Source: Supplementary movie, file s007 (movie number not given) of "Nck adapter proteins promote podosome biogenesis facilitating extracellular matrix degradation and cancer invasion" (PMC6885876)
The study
The authors use live and fixed fluorescence imaging, gene silencing and biochemistry in cultured cells, mainly human umbilical vein endothelial cells (HUVEC), to study the adaptor proteins Nck1 and Nck2 and the scaffolding protein Dok1 in podosomes, which are actin-rich adhesive structures that can degrade extracellular matrix.

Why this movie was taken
It follows Dok1 and actin together in living cells. Labels read Dok1-YFP (green) and Actin-LifeAct-Cherry (red); LifeAct reports F-actin and serves as the podosome marker. Two separate cells are shown side by side, Cell1 (left) and Cell2 (right). From the methods, these are most likely HUVEC on fibronectin-coated glass, imaged by TIRF, which shows only the part of the cell close to the glass. The results text describes Src-transformed cells, but whether that applies here is not stated. Frames are 15 s apart; the printed clock (h:min:s) runs from 00:00:15 to 00:55:45. No scale is given.

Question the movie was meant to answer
Where is Dok1 relative to F-actin in these cells, and how do the two signals change over time?

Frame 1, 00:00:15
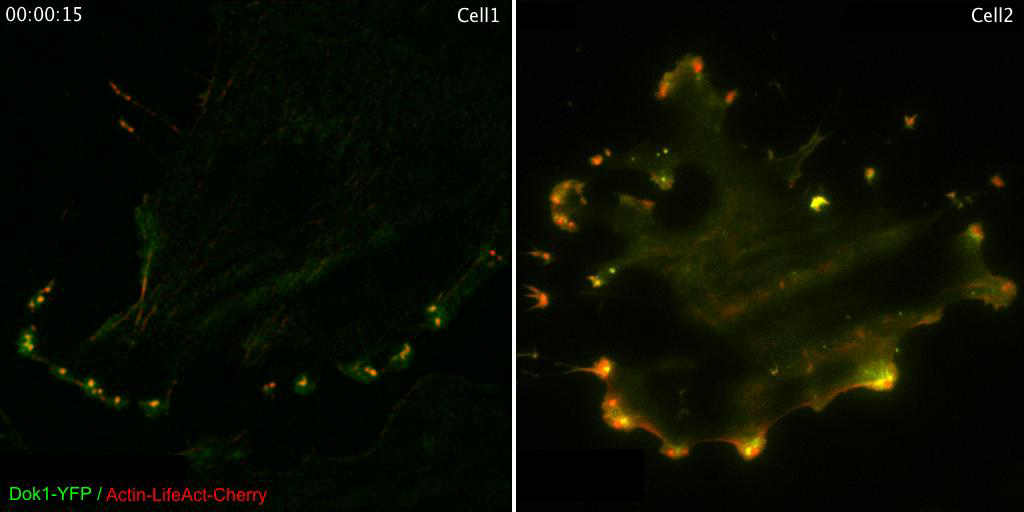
Adherent cells, probably HUVEC, are holding the matrix through integrin-based contacts, many of them at the cell margin. In podosomes, known from other work, Src-family kinase signalling and Arp2/3-driven polymerisation build a short-lived F-actin core, surrounded by integrins and adaptors, where proteases can be delivered to degrade matrix. Dok1 is a scaffold whose PTB domain can bind integrin β tails and whose phosphorylated tyrosines recruit SH2 proteins such as Nck. The movie asks whether Dok1 sits in the core or around it, and whether it comes and goes with the actin.

Both cells already have such sites. Cell1 carries a chain of compact LifeAct puncta along its lower edge, consistent with podosomes, each set in or beside a somewhat broader Dok1 patch; its interior has only faint actin fibres and weak Dok1 streaks. Cell2 is anchored at protruding corners joined by concave actin arcs, a shape that suggests edge tension. Its corners hold dense F-actin foci, while Dok1 overlaps them and extends inward in short streaks that resemble focal adhesions. Dok1 is therefore enriched at actin-rich adhesions but does not match F-actin exactly: the arcs are mostly LifeAct. One frame cannot show turnover or which protein arrives first.

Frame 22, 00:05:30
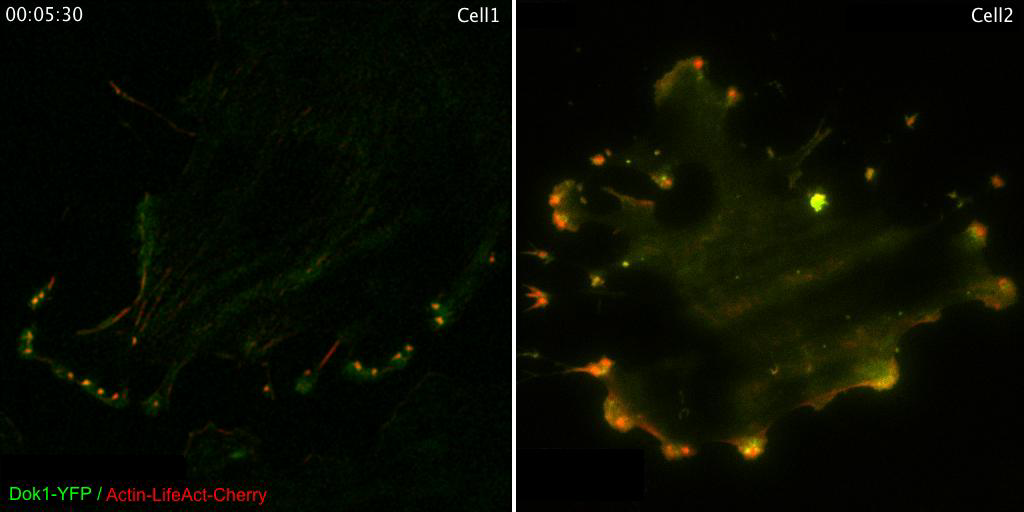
The adhesive sites last longer than the actin cores within them. In Cell1, Dok1 patches hold nearly the same positions along the lower edge for five minutes, while the LifeAct puncta inside them regroup; at the lower left, irregular clusters become a row of more evenly spaced dots. This fits podosome cores being rebuilt by local actin polymerisation and disassembly on a longer-lived adhesive platform where Dok1 is held, probably by integrins or phosphotyrosine partners. Sampling cannot show whether individual cores moved or were replaced.

Cell1 also remodels other actin: bundles thicken and shift beside its concave left margin, and from about 00:04 a new punctum forms just below them. On the lower edge, a straight, Dok1-poor fibre now spans a dark gap between a Dok1 patch and the nearest part of the cell body. It is probably a taut strand or retraction fibre left as the edge between adhesions draws in, with the Dok1 patch as its anchor, although under TIRF the gap could also be membrane raised off the glass.

Cell2 keeps its corners and arcs. At its top corner one F-actin focus fades while diffuse Dok1 remains, again suggesting looser coupling; Dok1 at the lower-right corner dims, though bleaching may contribute.

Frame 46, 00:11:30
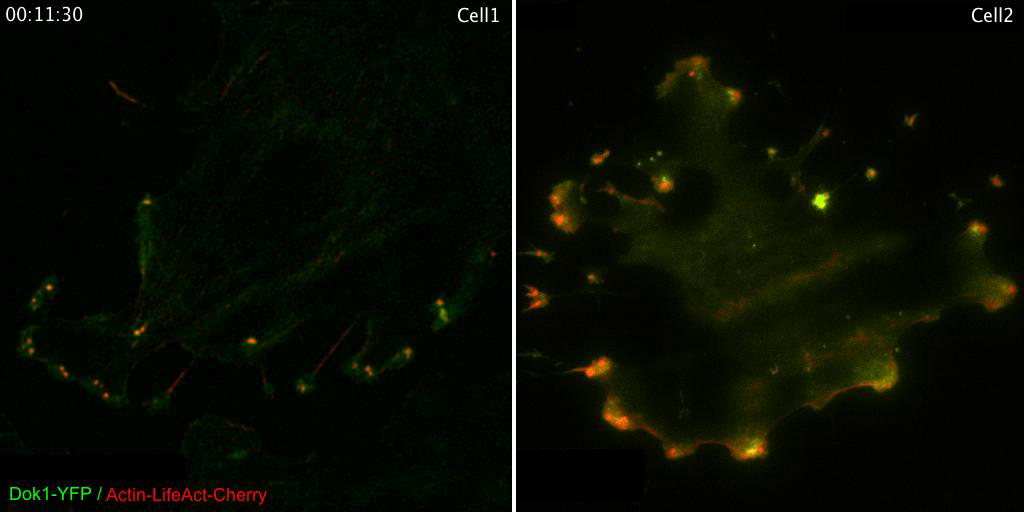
Cell1 is changing the kind of actin attached to its Dok1-rich adhesions. Beside the concave left margin, the thick bundles disassemble over a few minutes, and the punctum below them gains a close partner, with Dok1 at both. Higher on that margin, a new core forms at the tip of a Dok1 streak that was already present. The streak therefore comes first, but the tip already held a trace of F-actin, and from about 00:08 Dok1 and LifeAct rise there together, so no clear order is visible at the core itself. Another bright Dok1-positive punctum appears inside the lower edge. In other cells, Src signalling can lower RhoA-driven tension locally and favour podosome assembly over stress fibres; that may be happening here, but neither activity is reported.

Along the lower edge, a curved, Dok1-lined border narrows within about two minutes into a second straight, Dok1-poor fibre, which later shortens, while its neighbour persists and lengthens. Both now cross dark gaps from a basal Dok1 patch to the cell body, as retraction fibres would if the edge between adhesions pulled inward.

Cell2 keeps its anchoring corners. The foci within them regroup modestly, and an actin arc between the two lowest corners becomes slightly more distinct, while Dok1 stays concentrated at the corners.

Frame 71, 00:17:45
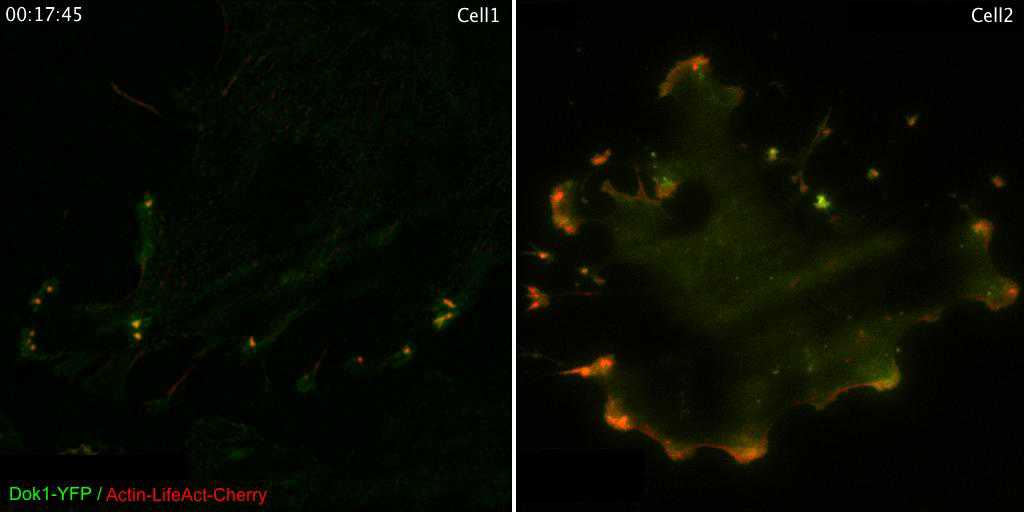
Cell1 has begun to withdraw its lower edge. Between its left corner and the nearest straight fibre, LifeAct puncta disappear one after another over about five minutes. Their Dok1 patches then fade and draw out into streaks pointing toward the cell body, while the lobe they bordered darkens and narrows. The adhesive platform is probably being released as the edge pulls in, so the earlier view that Dok1 outlasts the cores holds only briefly there. It still holds near the shorter fibre, where the punctum at its base fades while Dok1 remains. Contraction of the cell body or weakening of the adhesions could drive this, and neither is reported.

Sites elsewhere gain actin. The lower end of the concave left margin now has two separate Dok1-positive cores, and those on the right become brighter and elongated within a Dok1 patch.

In Cell2, one top-corner focus fades within a few minutes. The bottom corner becomes richer in F-actin because Dok1 falls more than LifeAct, suggesting Dok1 release, though YFP bleaching may contribute. Actin spikes form beside the upper-left notch, and from about 00:16 the dim region on the left side of the body starts to brighten.

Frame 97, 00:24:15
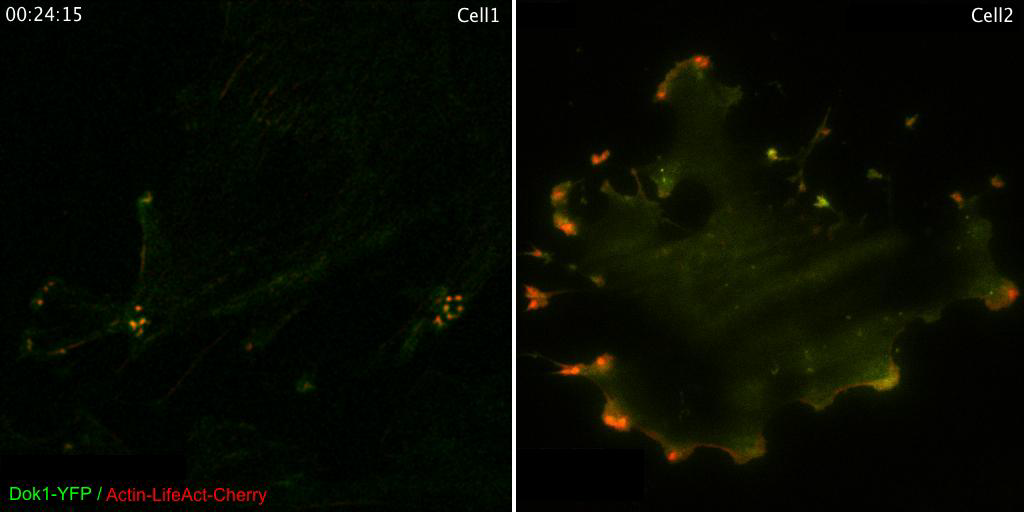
Cell1 is building multi-core podosome clusters at two sites while the edge between them retracts. The lower end of its concave left margin goes from two LifeAct cores to about five, and the elongated actin on the right resolves into separate dots by 00:21, then a small ring-like group. Dok1 lies around and between these cores, fitting a shared adhesive platform on which Arp2/3 probably seeds new cores, though splitting of existing ones is possible. The lower-edge cores between the clusters dim or vanish. Next to the right cluster, the old edge patch stretches into a Dok1 streak that leads toward it, and one Dok1 patch stays behind in the cleared gap with little actin.

Tension probably accompanies the retraction. The left lobe thins into arms, and by 00:22 straight, Dok1-poor fibres run along them from the left cluster to the left corner and up the concave margin.

Cell2 redistributes actin among its corners. The bottom corner loses about a third of its LifeAct within about two minutes while Dok1 falls less, and its neighbour condenses a compact focus. The top corner gains a second focus, while the upper-right corner loses its focus and its edge draws back. The left side of the body spreads in close contact with the glass toward its outlying anchors.

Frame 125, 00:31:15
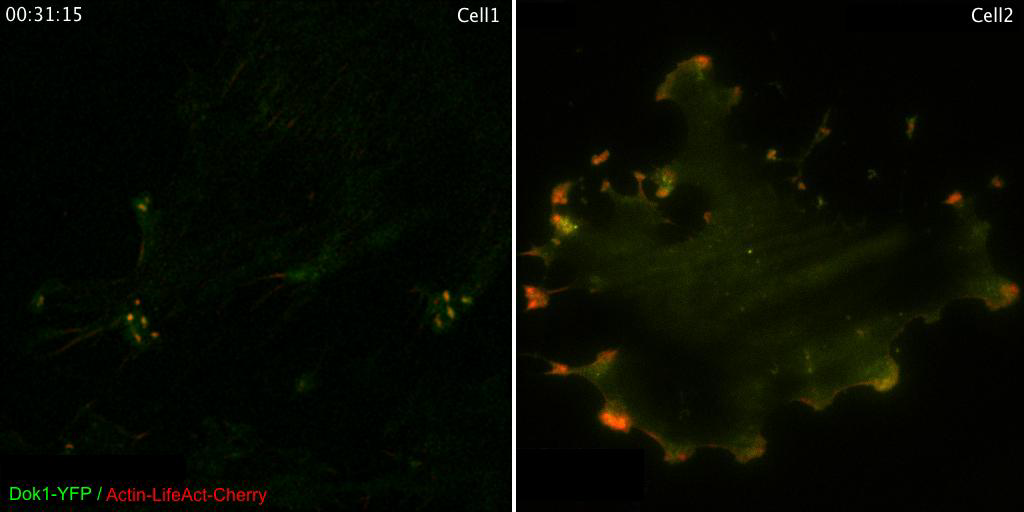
Cell1 has pulled its lower edge back to a concave border between its two podosome-like clusters; less than half of the lower-left area that was bright against the glass early on is still so. The clusters persist while their contents change. The left one opens from a tight group into spaced cores across a broader Dok1 area. On the right, the ring-like group breaks up after 00:26:30, and later cores are fewer, elongated and richer in Dok1. This fits local actin turnover on persistent adhesive platforms, though core movement also contributes to an unknown degree.

The last lower-edge cores fade as the edge leaves them, and one stationary Dok1 patch remains outside the new border. Dok1 condenses in the inner band, now part of that border, by 00:27:45; thin actin fibres become distinct at its tip only between 00:29:30 and 00:31:15. No round core forms there, so Dok1 probably also accompanies tension-bearing adhesion. More strands also join the left cluster to the left corner as the remaining lobe splits.

In Cell2, an upper-left site shifts from F-actin-rich to Dok1-rich, while two isolated contacts lose Dok1 and one of them retains actin. Such opposite shifts argue against bleaching alone and suggest Dok1 and actin turn over partly independently. The large lower-left focus persists, whereas the bottom corner's compact neighbour loses nearly half its peak LifeAct.

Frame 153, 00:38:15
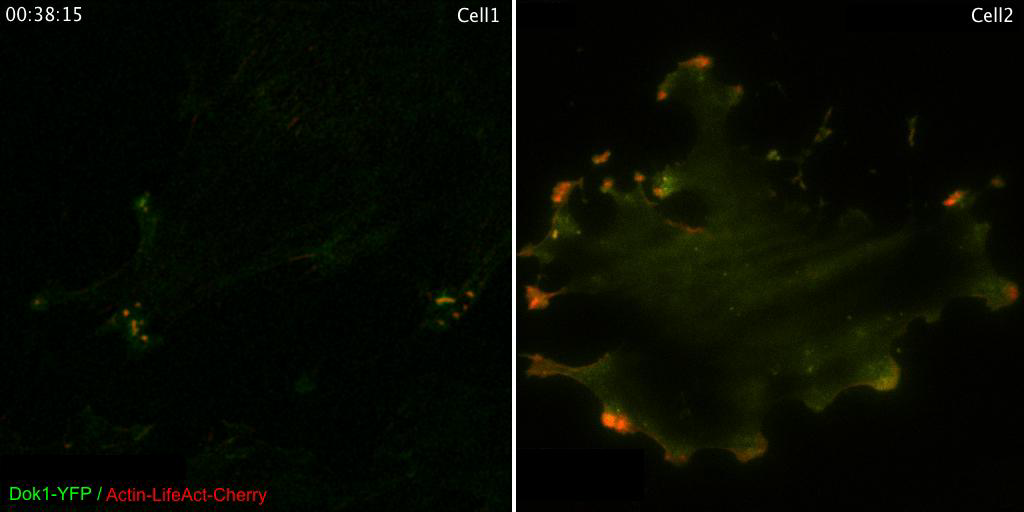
Cell1 continues to withdraw while renewing its podosome-like cores. The straight fibres linking the left cluster to the left corner are still present at 00:33:30 but nearly gone by 00:34:45, as the lower arms of the old lobe retract; one arm still reaches the corner, which keeps a small LifeAct punctum. The left cluster persists without those fibres, so it does not need them. At the inner band, the Dok1 patch and its actin fibres move inward along the retreating border. The fibres weaken after 00:34:45 but are still attached to the patch, which suggests an adhesion sliding or being rebuilt under tension rather than simply released. The right cluster's elongated cores give way to about five rounder dots by 00:34:45, then spread, and one becomes a bar within the surrounding Dok1. Local actin turnover, core fusion or core movement could each produce this.

In Cell2, the upper-left Dok1 enrichment fades by 00:33:30, so its Dok1-rich state was brief. F-actin builds along the lower rim of the upper-left notch, then spreads into a Dok1-poor arc, probably through edge polymerisation followed by bundling. The lower-left arm loses its compact foci as it broadens and extends outward, while the large focus nearby endures.

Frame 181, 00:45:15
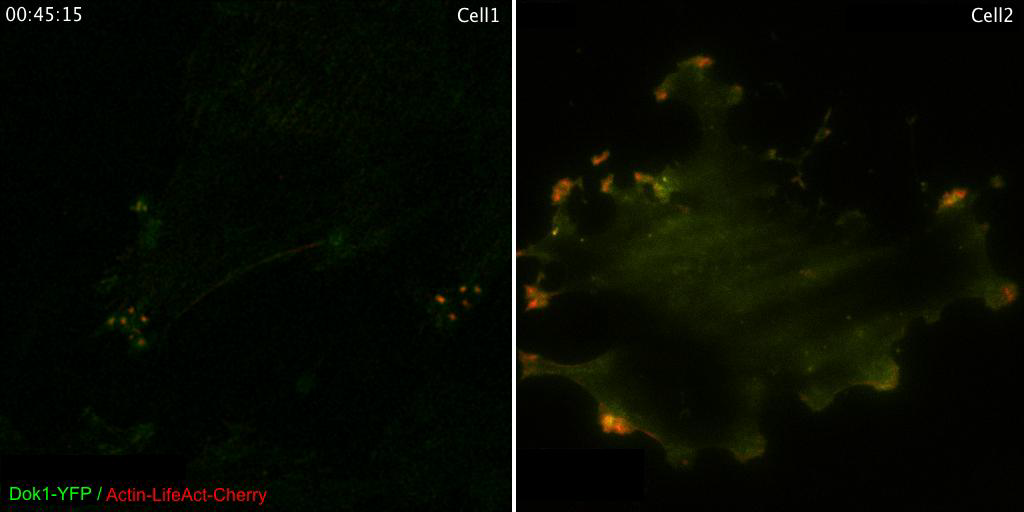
Cell2 is filling its upper-left notch as an actin-rich arc moves into it. The F-actin arc on the notch's lower rim advances as the gap shrinks, shortens into a compact patch by 00:43:00, then fades to a weak trace once the gap is nearly closed. This fits local edge polymerisation, probably Arp2/3-driven, followed by disassembly, and weakens my earlier idea that the arc was becoming a bundle. The dark notch also brightens overall, so under TIRF basal membrane settling onto the glass could contribute. Dok1 is not enriched along the arc; only its diffuse signal rises as the gap closes, so F-actin assembly alone does not concentrate Dok1. The long-lived lower-left focus loosens slowly after 00:43:00, becoming relatively richer in Dok1 as an actin strand appears along the adjacent edge.

In Cell1, the right cluster's bar separates into rounder cores by 00:41:45, which then spread while surrounding Dok1 weakens; the left cluster also resolves into spaced cores. The left corner loses its punctum by 00:41:45 and its Dok1 soon after, and its arm withdraws, consistent with adhesion release. Meanwhile a long fibre, richer in LifeAct than Dok1, grows from the inner Dok1 patch toward the left cluster along the retracted concave border. A tension-like cable can therefore form between adhesions beside podosomes.

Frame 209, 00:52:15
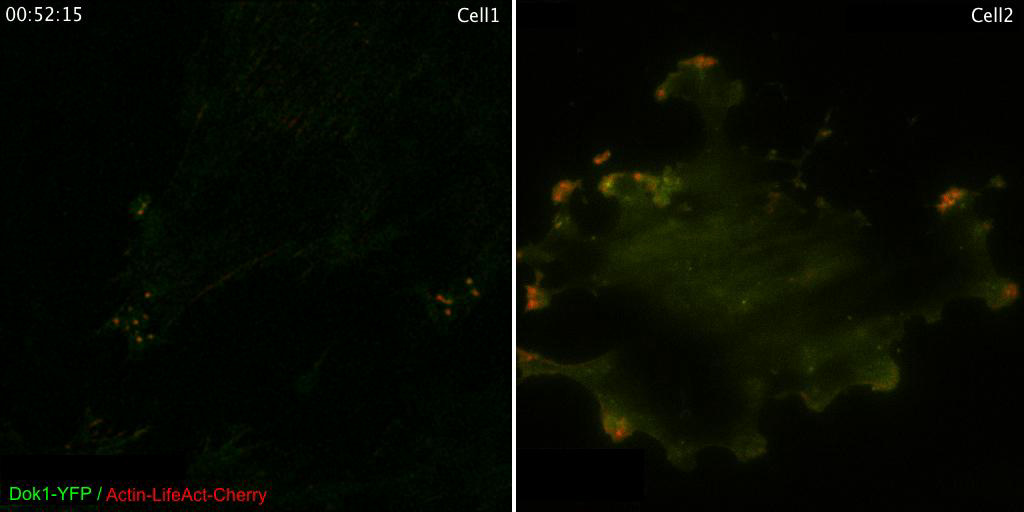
Cell2 is dismantling its longest-lived actin focus. The lower-left focus shrinks steadily to a smaller LifeAct-rich remnant by 00:52:15, losing about a third of its LifeAct but less of its Dok1. Net actin disassembly on a partly retained adhesion would explain this. The strand on the adjacent edge also fades. Along the outer rim of the upper-left notch, the opposite happens: between about 00:47:30 and 00:51:00 F-actin and Dok1 rise together, each roughly doubling, and link separate sites into a mixed band that reaches the older Dok1-rich patch at its inner end. New membrane is probably adhering there, although closer contact with the glass could contribute under TIRF.

Cell1 keeps both podosome-like clusters. The left retains spaced cores; on the right, separate cores become fewer, and two form a short bar, so core spreading is reversible. The inner Dok1 patch disperses while the long fibre on the concave border separates from it and then dims, consistent with weakening anchorage. Outside the border, a short, faint actin strand brightens on the Dok1 patch that was left behind during retraction. That patch carried a core and a fibre earlier, so actin is returning to an old site rather than following Dok1 to a new one.

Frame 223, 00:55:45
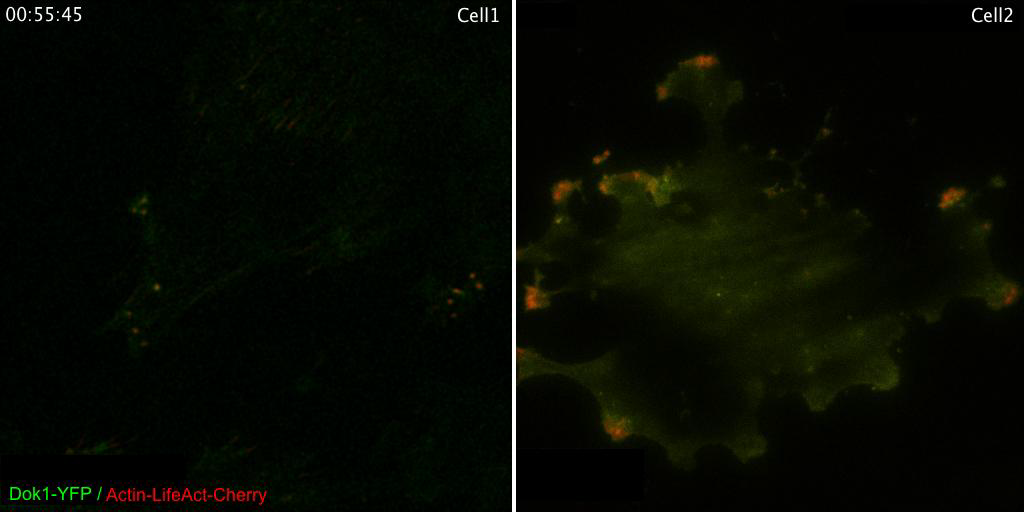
Cell1 is thinning out its left podosome-like cluster faster than it rebuilds it. About seven or eight LifeAct cores at 00:53:00 fall to about four by 00:54:00 and three by the end, while one bright core stands apart higher on the margin. Weak Dok1 remains around them, so net actin disassembly again outpaces Dok1 loss. The right cluster takes another course: its short bar resolves into separate cores, about five by the end, suggesting continued actin turnover on a retained site. The long fibre on the concave border becomes fainter, and the strand on the stranded lower Dok1 patch fades until it is barely traceable, so Dok1 at a site does not guarantee lasting actin.

In Cell2, F-actin forms a more continuous rim beside the former notch, while Dok1 stays strongest at its inner end; the two signals are sorting partly apart again. A dark gap widens next to it, probably where membrane retracts or lifts from the glass. The lower-left focus dims a little further but persists, so its decline has not yet led to complete dismantling. Across the movie, Dok1 and actin share adhesive sites but turn over partly independently.

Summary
These adherent cells, probably endothelial though the movie names neither cell type nor Src status, hold the matrix at Dok1-containing sites where F-actin cores are repeatedly built and dismantled. At 00:00:15, Cell1 carries a chain of podosome-like LifeAct cores along its lower edge. Straight, Dok1-poor fibres then span gaps between edge patches and the body, and from about 00:12 the lower edge retracts. Its cores vanish, one Dok1 patch is left behind, and by 00:31:15 actin is concentrated in two multi-core clusters flanking a concave border. These rearrange on retained sites through 00:45:15, as a cable forms along that border; the left has thinned by 00:55:45. Arp2/3-driven assembly, integrin engagement and contractile tension probably set this balance, but none was measured.

Cell2 stays anchored by protruding corners joined by concave actin arcs. Its left side spreads against the glass from about 00:16 to 00:31. Its bottom corners lose F-actin but keep weak Dok1, while a lower-left focus persists and shrinks late. Around 00:38–00:45, an actin-rich arc advances into its upper-left notch; Dok1 and F-actin rise together along the notch's outer rim after about 00:47:30. Overall dimming may include bleaching.

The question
The movie answers partly. Location is fairly clear: Dok1 is enriched at podosome-like sites, overlapping the F-actin cores and extending around them (Cell1, 00:00:15 and 00:31:15). It also marks fibre ends, while fibres and edge arcs are Dok1-poor (Cell1, 00:11:30 and 00:45:15). The signals often change together, but not in lockstep. They rose together at a new core on Cell1's left margin (00:08–00:10). Dok1 condensed before actin fibres in Cell1's inner band (00:27:45), and outlasted actin in Cell2's bottom corner and in Cell1's stranded patch; elsewhere Dok1 fell first. No fixed order emerges. Two cells, merged signals, bleaching, edge retraction and TIRF's sensitivity to membrane height limit the answer, and the movie cannot show whether Dok1 is required.

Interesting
1. Cell1 replaces its chain of edge cores with two clusters as its lower edge retracts (by 00:31:15). Cores may be lost because the edge leaves them, or core loss may release the edge; competition between sites for actin regulators is another guess. The redistribution is clear; its cause is not. A membrane marker with core tracking on fluorescent gelatin, and local Arp2/3 or ROCK inhibition, would show which comes first and whether clusters degrade more matrix.

2. Dok1 condenses in Cell1's inner band by 00:27:45, before thin actin fibres become distinct, and no round core forms. The patch then moves inward with the retreating border and anchors a cable. Dok1 may also serve focal-adhesion-like, tension-bearing sites. Confidence is moderate, from few events. Paxillin or zyxin co-imaging, with ROCK inhibition and washout, would test this.

3. The F-actin arc that advances into Cell2's notch shows no Dok1 enrichment, whereas the nearby outer rim gains Dok1 and F-actin together minutes later. Dok1 may need adhesion, not actin assembly alone. Confidence is moderate for the contrast and low for the cause. A membrane marker would control for contact with the glass; Dok1 PTB-domain mutants and integrin blockade would test recruitment.

